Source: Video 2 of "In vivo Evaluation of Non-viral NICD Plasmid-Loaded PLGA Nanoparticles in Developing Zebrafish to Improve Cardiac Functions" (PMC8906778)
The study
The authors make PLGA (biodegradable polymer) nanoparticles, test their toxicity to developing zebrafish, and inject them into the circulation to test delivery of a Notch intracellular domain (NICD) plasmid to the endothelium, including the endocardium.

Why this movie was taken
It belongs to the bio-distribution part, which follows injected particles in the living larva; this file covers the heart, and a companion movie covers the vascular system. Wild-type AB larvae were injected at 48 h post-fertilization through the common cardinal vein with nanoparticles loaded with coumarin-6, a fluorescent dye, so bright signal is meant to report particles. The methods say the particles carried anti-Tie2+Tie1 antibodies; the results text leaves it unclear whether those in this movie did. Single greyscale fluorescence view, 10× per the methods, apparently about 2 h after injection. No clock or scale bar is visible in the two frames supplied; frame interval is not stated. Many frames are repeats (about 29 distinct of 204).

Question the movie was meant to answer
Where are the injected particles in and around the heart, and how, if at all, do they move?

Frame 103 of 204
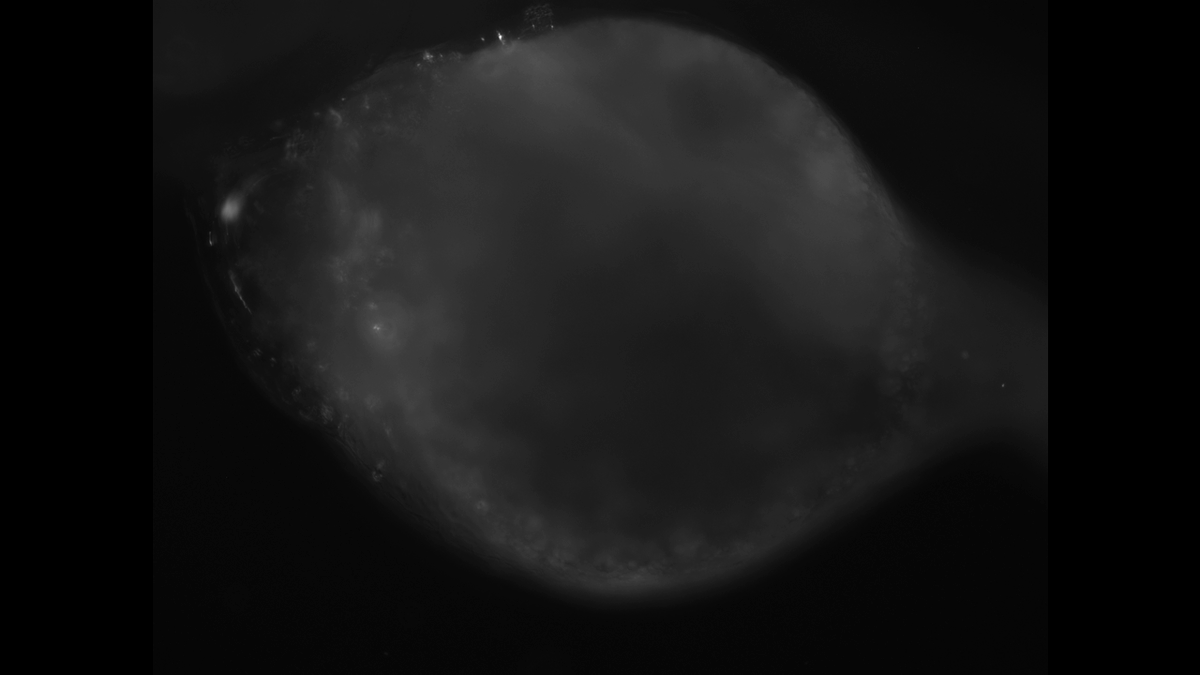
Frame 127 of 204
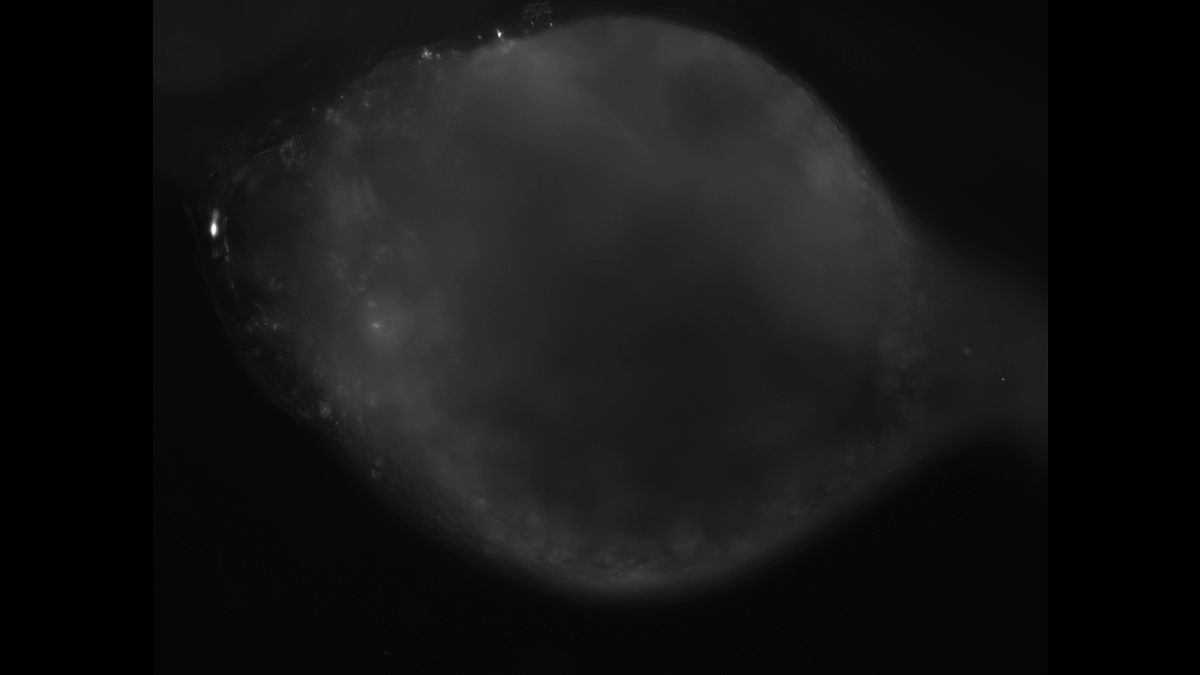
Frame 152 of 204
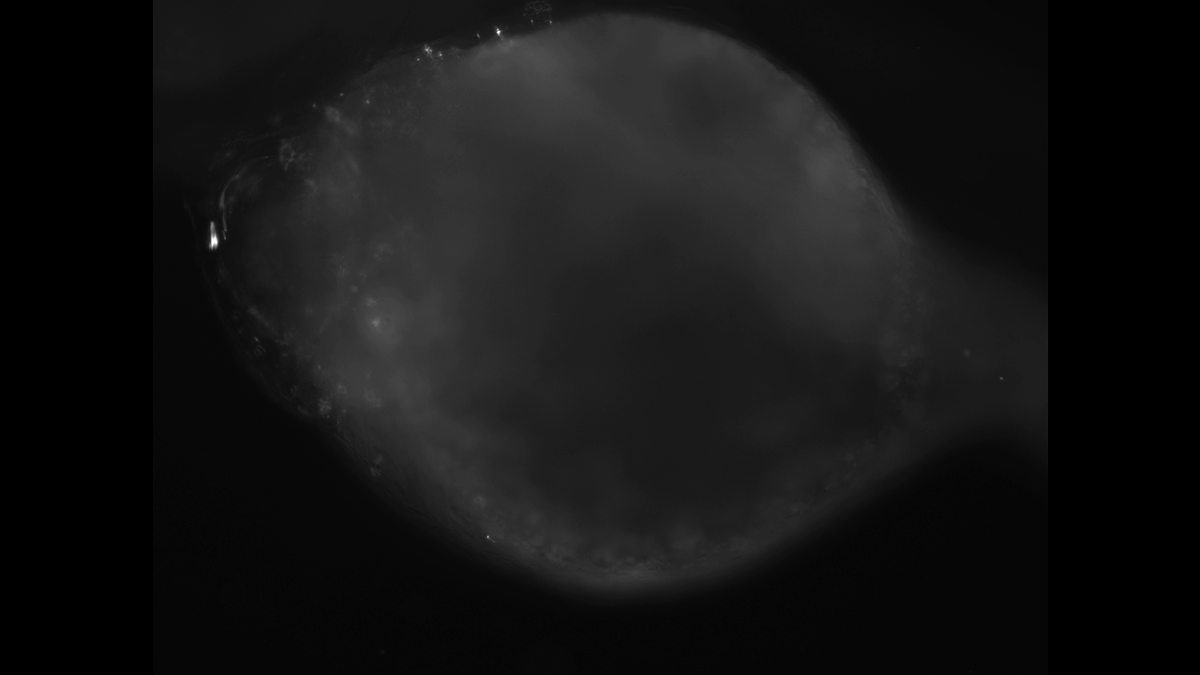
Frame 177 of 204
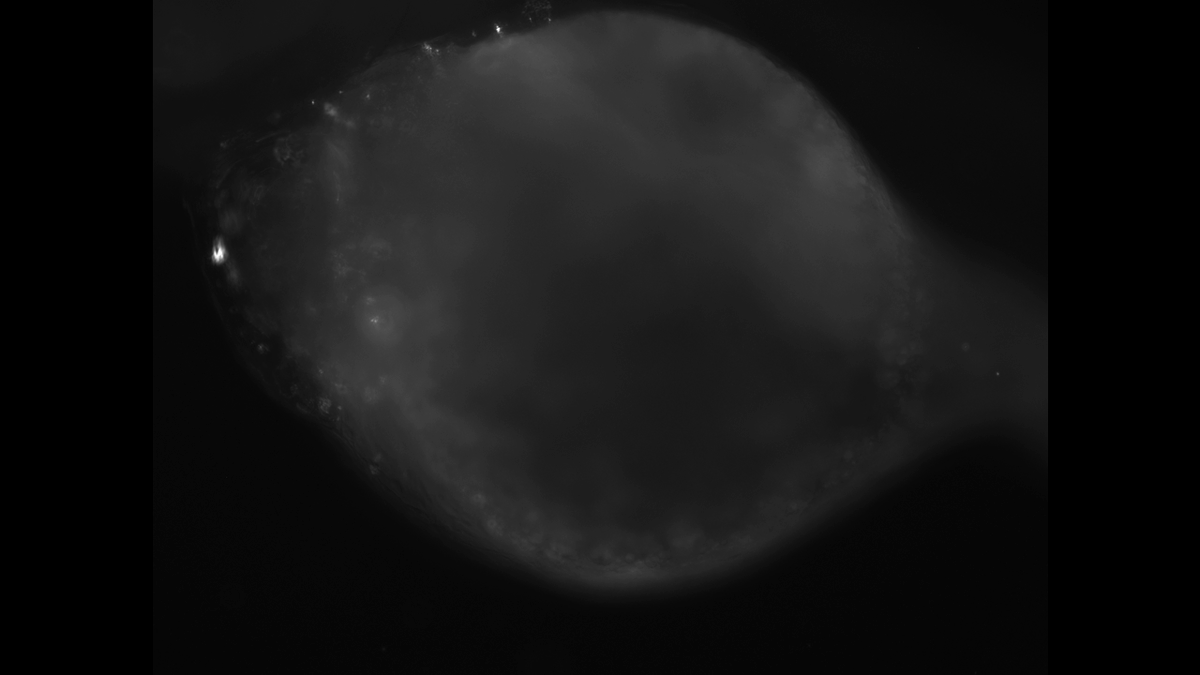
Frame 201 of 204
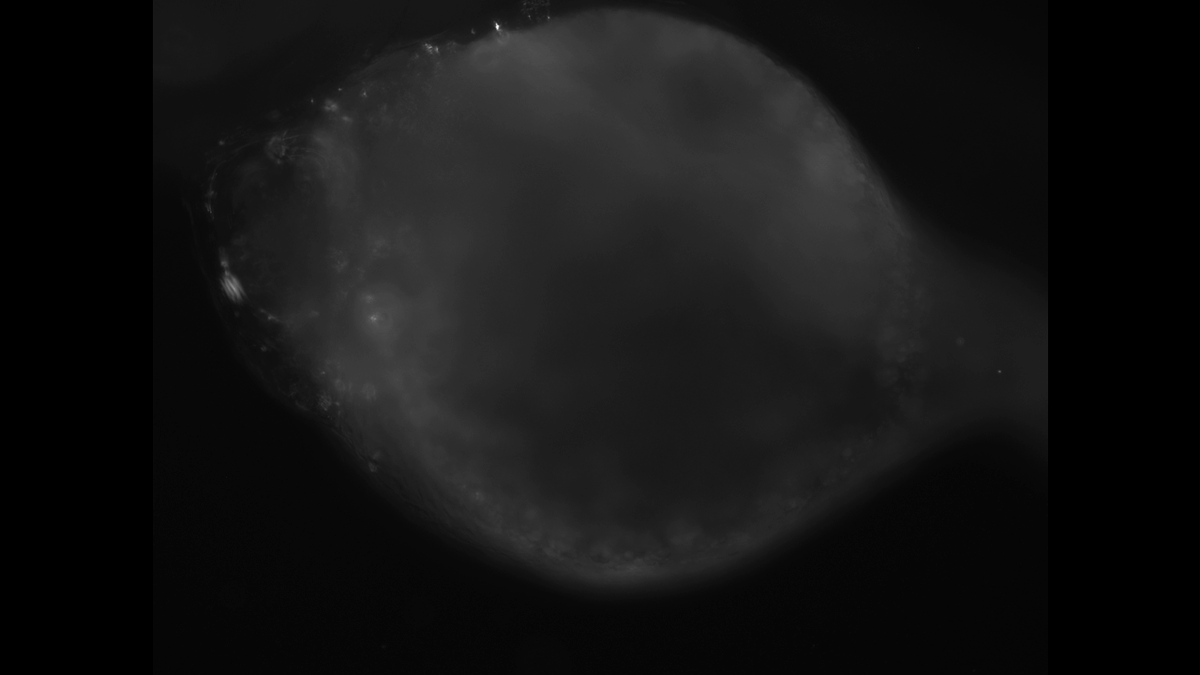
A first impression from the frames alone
Stop-and-go motion with a period of two images: heartbeat rocking on top of a real net drift. Frames: from 103 to 177 the patch barely moves, or slips slightly back, in one image and then advances in the next. Its shape alternates between long smear and compact spot in step. The alternation weakens as it accelerates toward 201. Step size does not follow the uneven spacing of the listed frames, so irregular sampling is a poor explanation. Inference: the camera sampled nearly opposite phases of one periodic driver. Even-numbered and odd-numbered images both advance along the same path, so the progress is not just a stroboscopic view of a wall orbit. Smears are also often longer than the net step, as expected when oscillation is larger than drift.

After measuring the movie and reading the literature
Bright clump advances in a two-picture rhythm
In one movie of one fish larva, a glowing clump of injected particles beside the heart advances, stalls or slips slightly back, and advances again every second picture; the rhythm fits a heartbeat photographed about twice per beat, but no heart trace was recorded to prove it.

No heart trace, camera timestamps or second frame rate exist for this movie, so the cause cannot be proved. What follows concerns one clump in one fish.

The stop-and-go is real. The file holds 29 distinct pictures, 0.2 s apart by the published time stamps. With specimen drift removed, the clump moves 10.4, 0.6, 10.4, -2.1, 7.1, -0.1, 9.5, -2.6, 9.5, 0.6, 7.6 px in successive pictures. Position, length and upstream edge zigzag in 16 of 16 triplets, p = 0.0002. The backward slips are small and depend partly on threshold. The downstream edge keeps advancing and both alternate series progress, so net transport is real in this recording.

A camera fault is unlikely but not excluded. Static anatomy zigzags too: in the vertical direction by 1-27% of its drift, and horizontally by up to 72% in one region, though by only about 0.1 px. The clump zigzags by 101%, or 4.5 px. Noise and overall brightness do not alternate.

The heart is the likely driver, at about 80%. A band beside the loop flips brightness in 16 of 16 later comparisons. Earlier pictures are contaminated by the clump crossing that band, and I chose the band after seeing a map. One of three other tracers, moving up the far side, takes large and small steps at the same pictures as the clump; a second is suggestive; a third, ahead of the clump, does not alternate. The clump does not alternate either while blurred in the first twelve pictures. At least one yolk box agrees in sign as often as the band, at far lower amplitude. The fitted rhythm means about 150 beats per minute, plausible beside about 180 a day later in Fig 5 but above the 110-130 quoted in the introduction.

The authors already report slow rolling 'along the endocardium and the heartbeat' and arrow this clump in Fig 3; the alternation is absent from what I read, and their five later stills all fall on one parity. To-and-fro flow with net transport is established in the embryonic heart, so this is a new example of a familiar behaviour.

Location stays open. Tracers share one rotational sense around most of a ring, which would suit fluid around the heart, but none was followed fully round and the ring is ventricle-sized. The practical lesson is narrow: in this movie, speed from single steps misleads and should be measured over pairs of pictures. The tail movie cannot test the claim.

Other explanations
1. Alternating camera intervals (about 8%). For: static anatomy zigzags slightly, dy by 1-27% of its drift in four regions (median 9%), and dx by up to 72% in the bottom yolk (0.134 on 0.186 px; median dx 33%); yolk difference energy also alternates weakly. Against: the patch zigzag is 4.47 on 4.41 px (101%), it reverses, and the static fractions differ by region and axis whereas a timing fault should scale all alike. Body rocking fits these better, but timestamps are lacking.
2. Duplicated or blended frames (about 1%). Against: static holds, equal noise (0.605-0.616 from idx 4) and equal global brightness in both parities, odd centroids not midpoints.
3. Pure stroboscopic view, no net drift (about 4%). Against: one-beat sampling needs 300 beats/min; half-beat sampling would separate parities, but they interleave on one path; the downstream edge advances; tracers travel the same rotational way at different speeds. Not tested at another frame rate.
4. Non-cardiac periodic driver, focus or shape rotation (about 7%). For: no heart trace; patch blurred early. Against: shared parity with one tracer and the later band.
5. Endocardial rolling, intracardiac suspension or pericardial transport: location not resolved.

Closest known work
Nearest: PMC8906778 (source, passages read): same patch, slow heartbeat-associated rolling stated. Left as new: only the two-image stall/advance pattern and the separation of net from oscillating motion in this one patch.
PMC2773122 (passages read): forward and reversing flow within each cardiac cycle at the zebrafish AV canal, 36-58 hpf. Same kind; differs: blood flow direction scored at the canal, not a clump on the contour.
PMC5946799 (passages read): regurgitant phase with net pumped volume in the ~3 dpf atrium. Same kind; differs: calibrated intracardiac flow.
PMC7754311 and PMC4048602 (passages read): cell clusters free in the pericardial cavity; heartbeat-generated fluid flow described or its necessity disputed (both cite Peralta 2013, not opened). Same: clusters carried around the beating heart; differs: cells, later stages.
PMC4263077 (passages read): video samples a periodic heart at different phases; a methods review.

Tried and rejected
Unequal timing, blending, duplicates and exposure alternation as main cause. Came out uninformative or against: parity power over the heart crop shows no dominant two-image peak; t map does not separate heart from yolk; a box at the centre of the ring has no clear alternation (0.15); the leading tracer does not alternate. Outer-membrane phase correlation was contaminated by the patch and dropped. Tail streak length was uninformative. I could not rerun the 266-box comparison on patch-free images only within the call limit.

